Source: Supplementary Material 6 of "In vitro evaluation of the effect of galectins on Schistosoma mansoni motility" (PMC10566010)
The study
The authors test whether the sugar-binding proteins galectin-1, -2 and -3 act directly on adult Schistosoma mansoni, a parasitic trematode. Worms recovered from infected mice are placed as one male-female pair per well of a 24-well plate, in serum-free RPMI-1640. They receive recombinant mouse galectin (10 µM) in PBS, or the drug praziquantel (10 or 100 µM) in DMSO as positive control; PBS and DMSO alone are the negative controls.

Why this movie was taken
It is one of a set of videos, apparently one per condition, supporting the motility assay. Pairs were filmed under a stereomicroscope after 24 h at 37 °C, 5% CO2, and motility was scored from 0 (none) to 4 (normal). Single unlabelled view, with no fluorescent marker; the worm material appears dark on a pale pinkish background. Neither caption nor frames state which treatment is shown, so this is unsure. No clock or scale bar is visible, and the frame interval is not stated.

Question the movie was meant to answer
How do the worms look and move after 24 h in this condition?

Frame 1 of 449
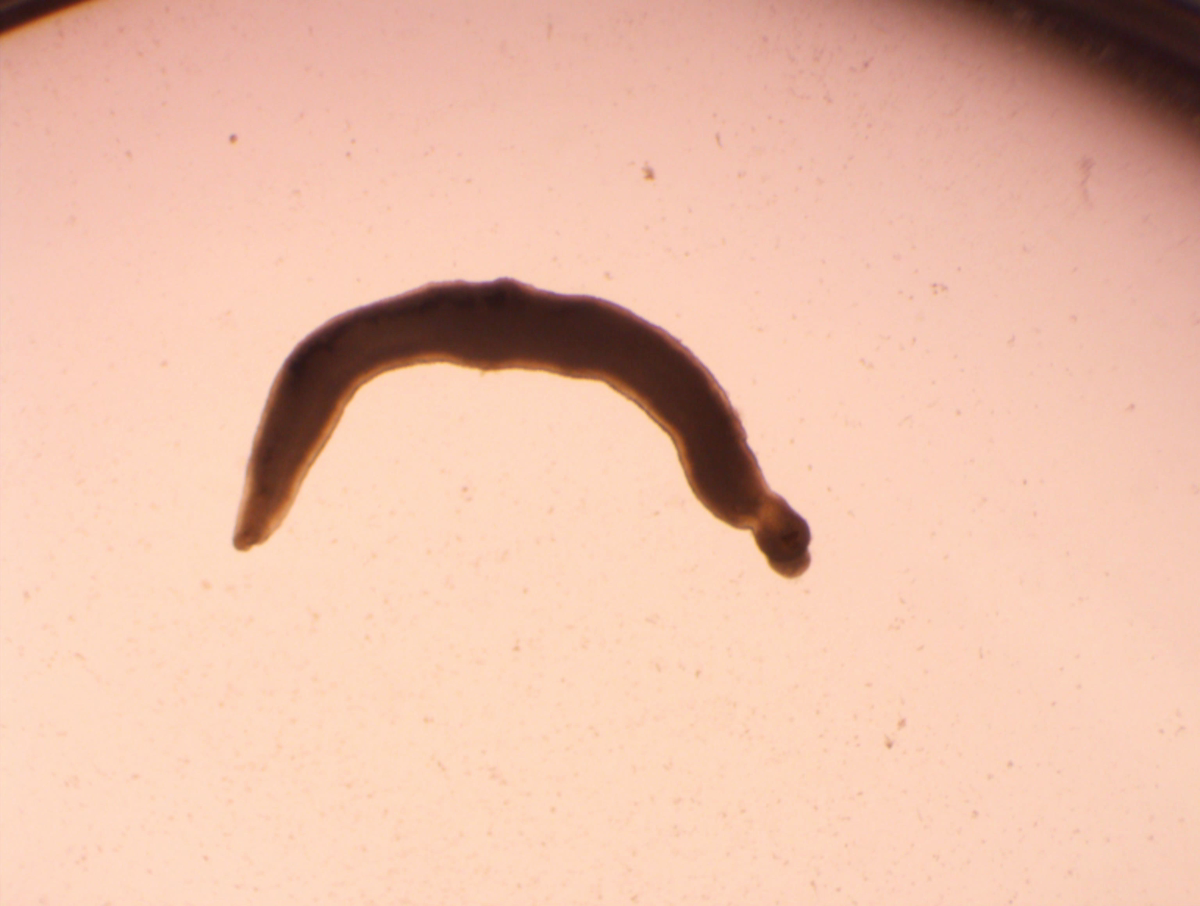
An adult *Schistosoma mansoni* lies free in the medium, probably a male. Its body is thick and ends in a narrow neck with a small knobbed head, which likely carries the oral and ventral suckers, while the other end tapers to the tail. The male is a flattened worm that rolls its sides into a gynecophoral canal to hold the slender female. No separate female is visible, so she may be hidden in the canal or outside the view.

Beneath the syncytial tegument, circular, longitudinal and diagonal muscles work against the body's soft tissue under nerve control, normally producing bending, lengthening and sucker attachment. The assay asks whether galectins, by binding sugars on the worm's surface, disturb this movement. Praziquantel is the comparison: in other work it activates the channel TRPM_PZQ, lets calcium in, and causes spastic contraction and tegument damage.

Here the worm is held in a smooth arch, stout and nearly opaque, with a paler rim that is probably tegument and outer body wall. The outline is mostly continuous, with a small bump on the outer curve and a sharp pinch at the neck. The stoutness could mean sustained muscle contraction, as under praziquantel, or a passing phase of normal movement; one frame cannot separate these, or show whether the worm is alive.

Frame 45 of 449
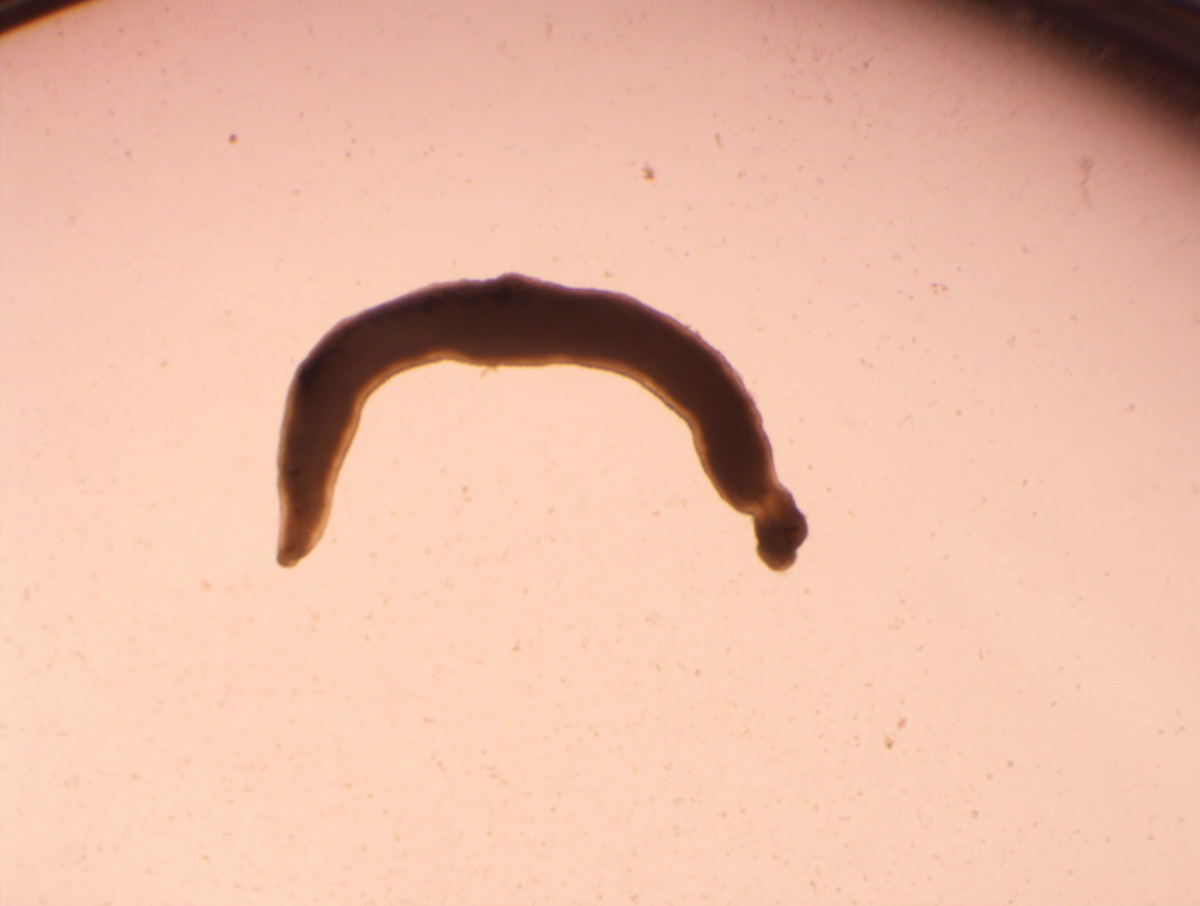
The worm is alive and its body-wall muscle still works: it slowly tightens its arch into a deeper U. The tail end swings inward toward the head, with the bend sharpening where the posterior third meets the midbody. Longitudinal muscle on the concave side probably shortens there while the opposite side yields, the body's soft, fluid-rich tissue transmitting the force. Particles around the worm stay in place, so flow or drift of the dish is unlikely to be carrying it.

The tail moves gradually for most of the interval. The largest step comes near the end, when the front of the trunk also bows outward and the head tips inward, its two lobes, probably the suckers, becoming more distinct. Such linked change at both ends suggests nerve-coordinated bending, though passive leverage could contribute.

Body thickness barely changes, so sustained contraction remains possible, but complete paralysis is ruled out. The small movement alone does not identify the treatment.

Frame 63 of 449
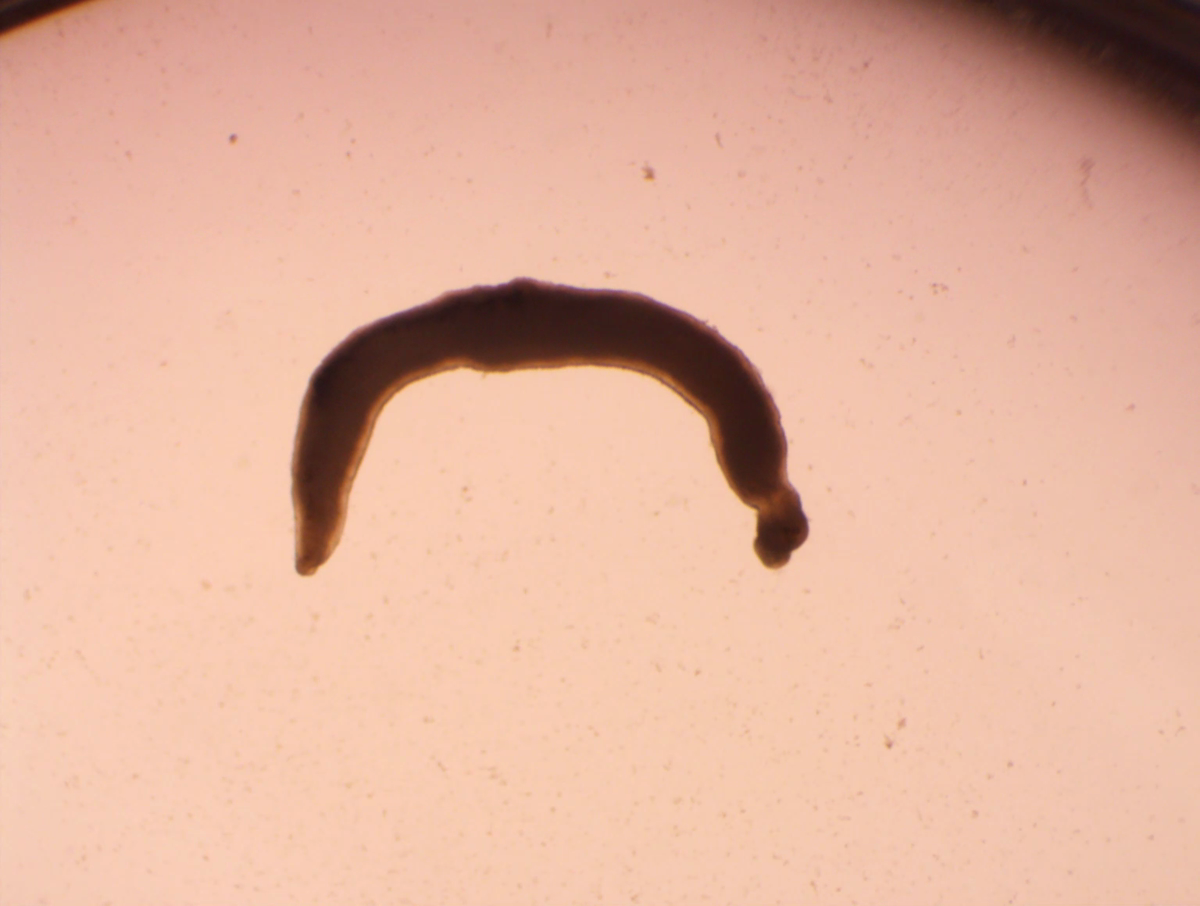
The worm keeps closing its U, but the bending is now almost entirely in the front of the trunk. The anterior trunk bows outward beside the neck and the forebody folds inward by about ten degrees, while the tip of the head stays almost in place, so the neck angle sharpens. The midbody, with its small bump, and the tail shift toward the head side. The tail tip moves farthest, yet the posterior third keeps its curve, so nearly all of its movement is passive carriage by the trunk.

Longitudinal muscle on the inner side of the anterior trunk and neck probably shortens slightly, pulling the body around the steady head tip. A sucker gripping the well floor could provide that anchor, but attachment is not visible, and a pivot at the narrow neck would look similar.

The shift is a slow creep of the tail, only about 2% of body length, with no clear reversal or travelling wave of contraction. Midbody thickness is unchanged, so this is gentle bending rather than elongation or crawling. A lull this short says nothing about the worm's general vigour or about treatment.

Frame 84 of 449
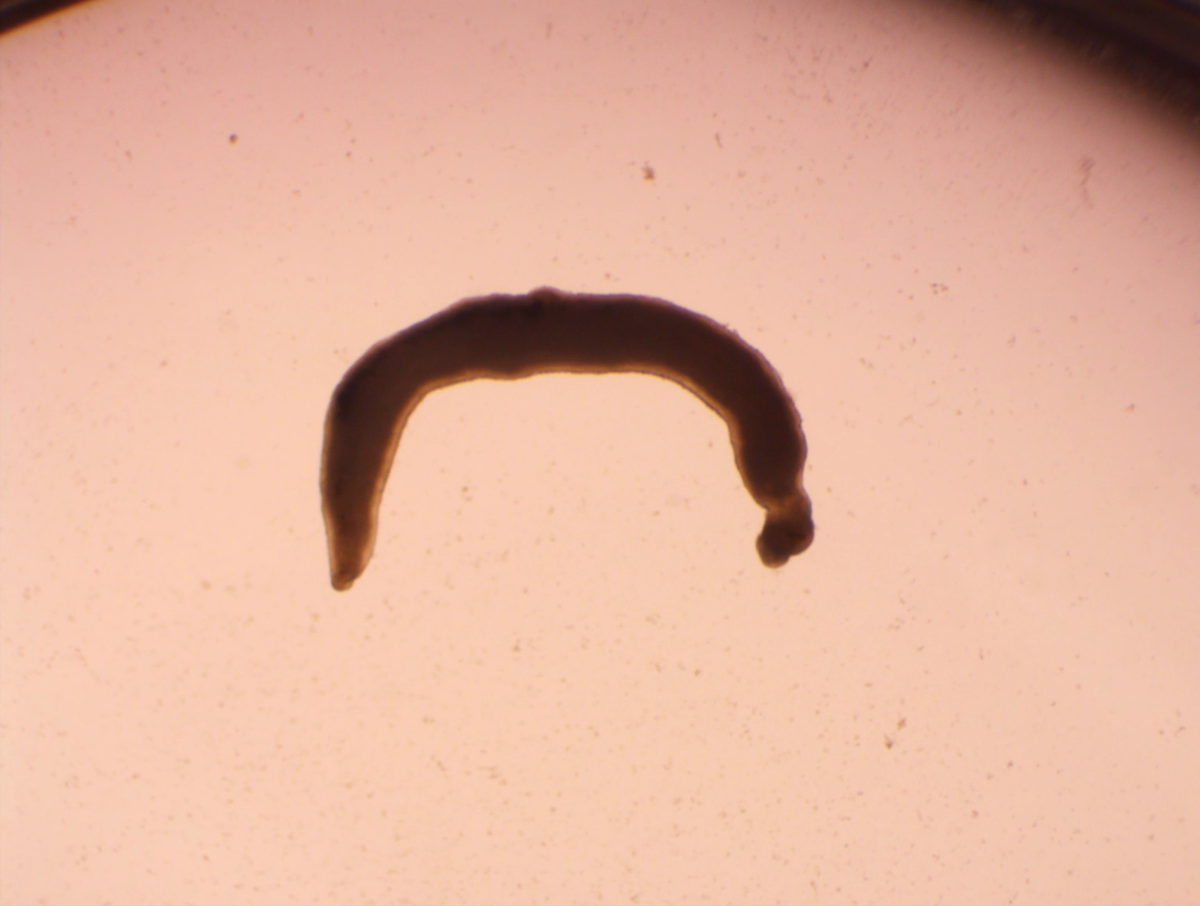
The worm bends farther in the same direction, and most of the movement comes in a burst rather than an even creep. The body is almost still for most of the interval, then the tail makes about three-quarters of its inward travel in the last four frames and is still speeding up when the interval ends. That surge points to a bout of neurally driven muscle contraction, although elastic release after slow tension could look similar.

The midbody shifts toward the head side and the anterior trunk bows farther outward. The tip of the head barely moves, but the forebody folds inward by about ten degrees, so the neck kinks more tightly. This fits the idea of a steady head tip acting as anchor or pivot. The rear of the body changes its own curve by only a couple of degrees, so the tail swings far mainly because it lies at the end of a long lever that the front is turning; posterior longitudinal muscle adds little.

Midbody thickness hardly changes, and no elongation, peristaltic wave or return stroke appears. The muscle responds intermittently, and quickly once recruited; this cannot tell which treatment was given.

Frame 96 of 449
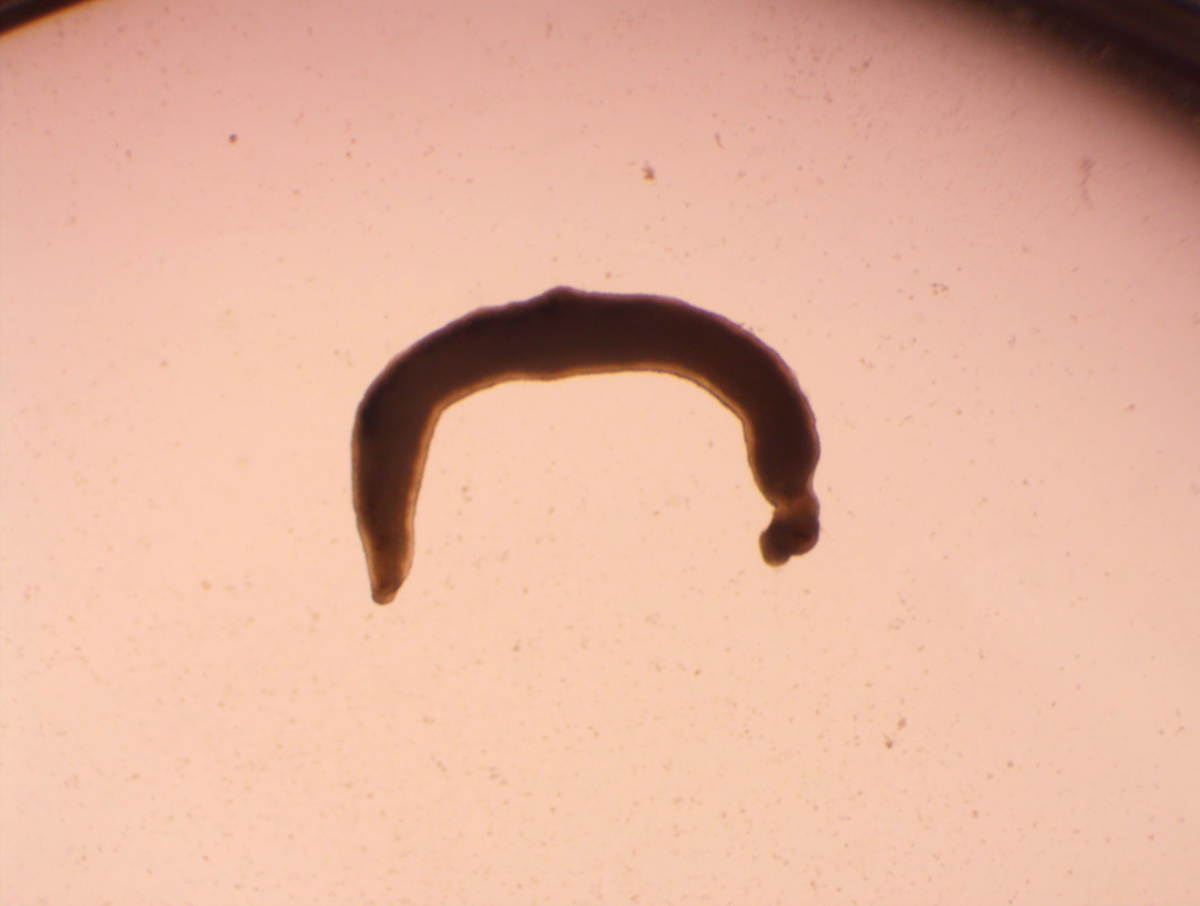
The worm is completing the bending stroke that began at the end of the last interval, then slowing without springing back. The tail makes about half of its inward travel in the first four frames, then creeps on in smaller steps. A short burst of muscle activation that fades while tension is held would fit, as would slow viscous settling of the soft body.

The trunk shifts toward the head side and bows farther beyond the head, whose tip is nearly stationary while the forebody turns a few degrees farther inward, tightening the neck kink. The posterior bend travels with the tail and keeps its angle, so the tail is again mostly carried. The arch also bends a little behind the small midbody bump, where the outer contour becomes more angular; inner-side longitudinal muscle there probably contributes.

The body neither thickens nor lengthens, and no peristaltic wave appears. The worm thus sustains directional bending, which still does not reveal the treatment.

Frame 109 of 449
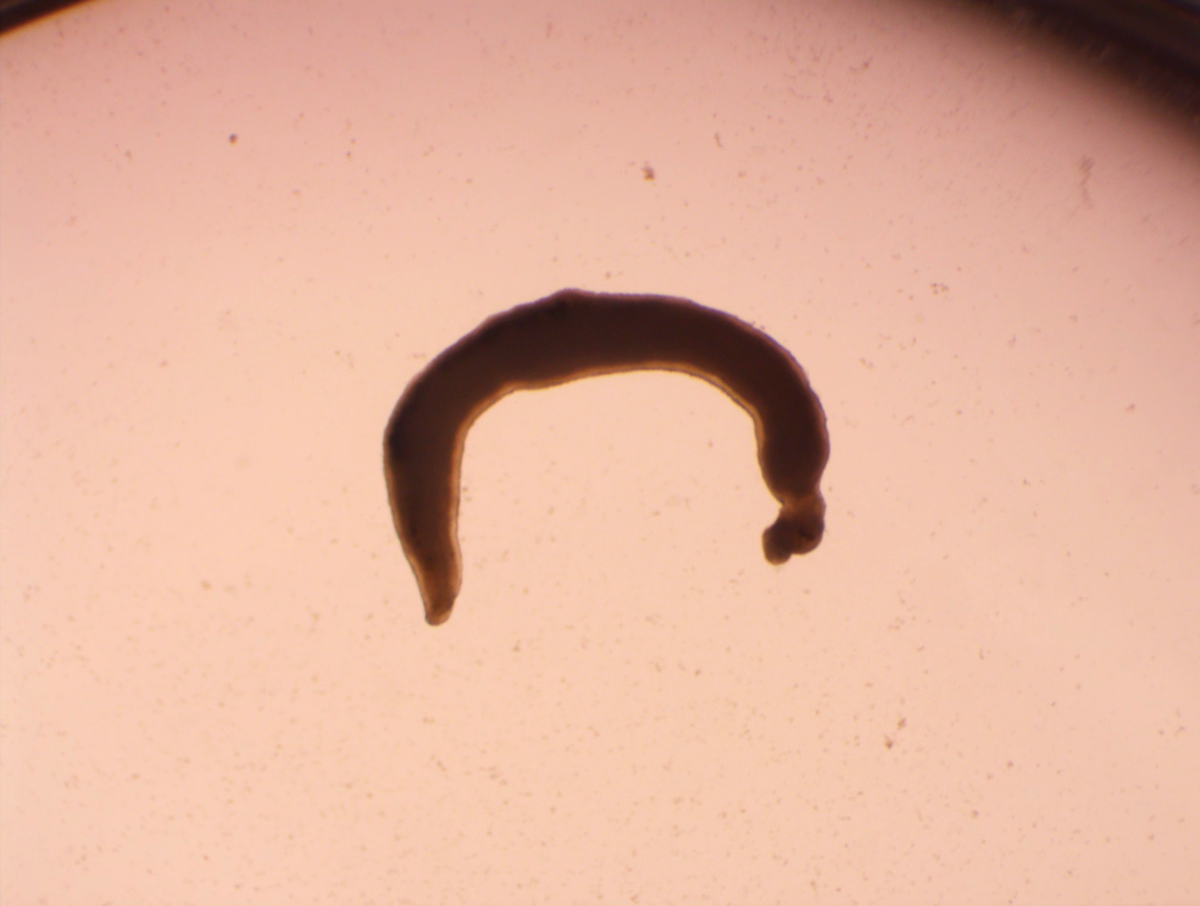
The worm makes a further inward bending stroke, now centred in the midbody just behind the small bump. The posterior half swings toward the head side almost as one piece, keeping nearly the same bend of its own, while the front of the trunk shifts only slightly outward beside a steady head. On the inner side of the arch, the contour behind the bump becomes more angular. This fits local shortening of longitudinal muscle there, with soft tissue bunching on the compressed side.

The tail starts slowly, speeds up mid-interval, then slows again. That renewed acceleration makes the viscous settling I offered earlier less likely as the whole explanation and favours a fresh bout of contraction, probably nerve-driven. The muscle therefore keeps being recruited in pulses that add to the same curve, while the site of bending has moved rearward from the front of the trunk to the midbody.

No relaxation or return stroke follows, and midbody thickness is unchanged. The bending has so far gone one way only, which does not identify the treatment.

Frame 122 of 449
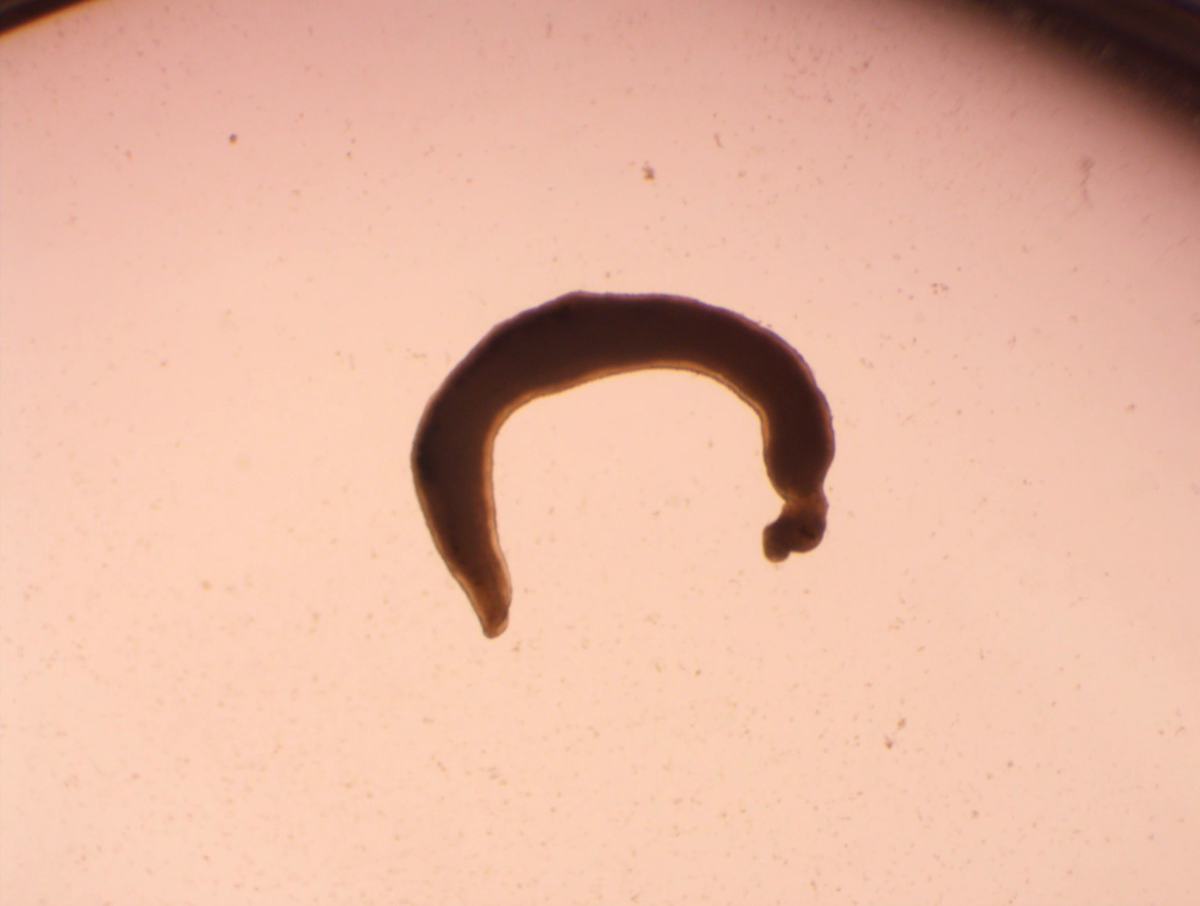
The worm keeps closing its arch, with contraction now looking more like sustained pull than a separate pulse. The tail swings toward the head side at a fairly even pace, about 7% of body length over the interval, and slows only a little later on. The posterior half pivots behind the small midbody bump, and the tail turns only marginally more than that segment, so most of its movement is passive carriage, with at most a little shortening by inner-side longitudinal muscle at the posterior bend.

The angular inner contour behind the bump softens into a gentler slope even as the bend deepens. The shortening has probably spread along the body wall, letting the bunched tissue redistribute, though slight rolling of the body could look similar.

The head tip stays almost fixed and the anterior trunk bows out only slightly, still consistent with an anchor or pivot at the front. With thickness unchanged and no return stroke, opposing muscle shows no sign of recruitment. Movement remains one-directional, and the treatment is still undetermined.

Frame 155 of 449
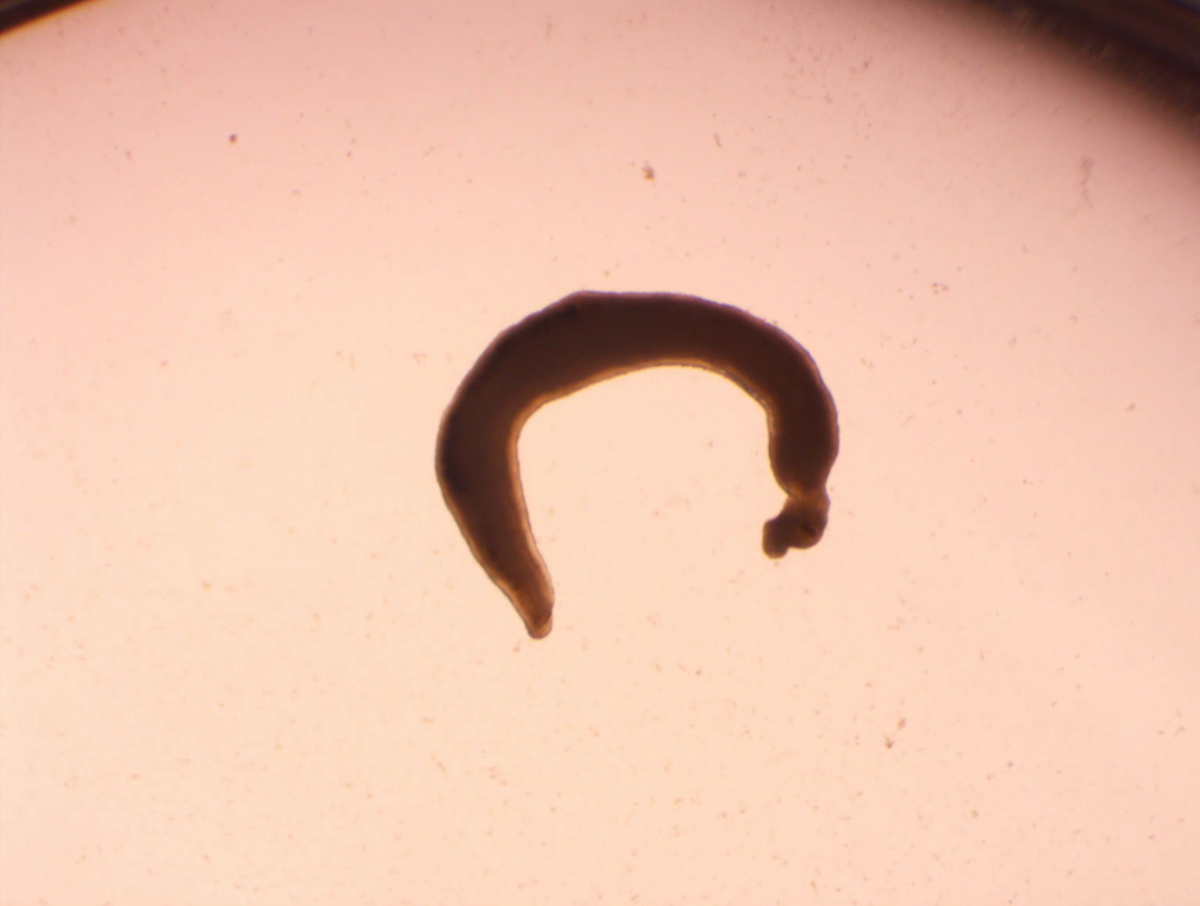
The worm's closing stroke is running down. The tail makes roughly two-thirds of its inward travel in the first half of the interval, then slows to a creep with no clear reversal. Muscle drive is probably fading while tension is held, or active pull is nearing balance with the stretched opposite wall and soft tissue. Without a recoil, these cannot be separated.

The remaining bending is shared between two places. The inner contour tightens at the corner leading into the posterior third, which closes by about three degrees, and the hinge behind the midbody bump closes by about as much, while the bump itself and the front of the trunk barely shift. The tail turns most because both bends add up along its length. Inner-side longitudinal muscle is therefore probably shortening weakly along the whole rear half rather than at one point.

The head changes its posture only slightly. Contraction persists, but it remains one-sided and is fading.

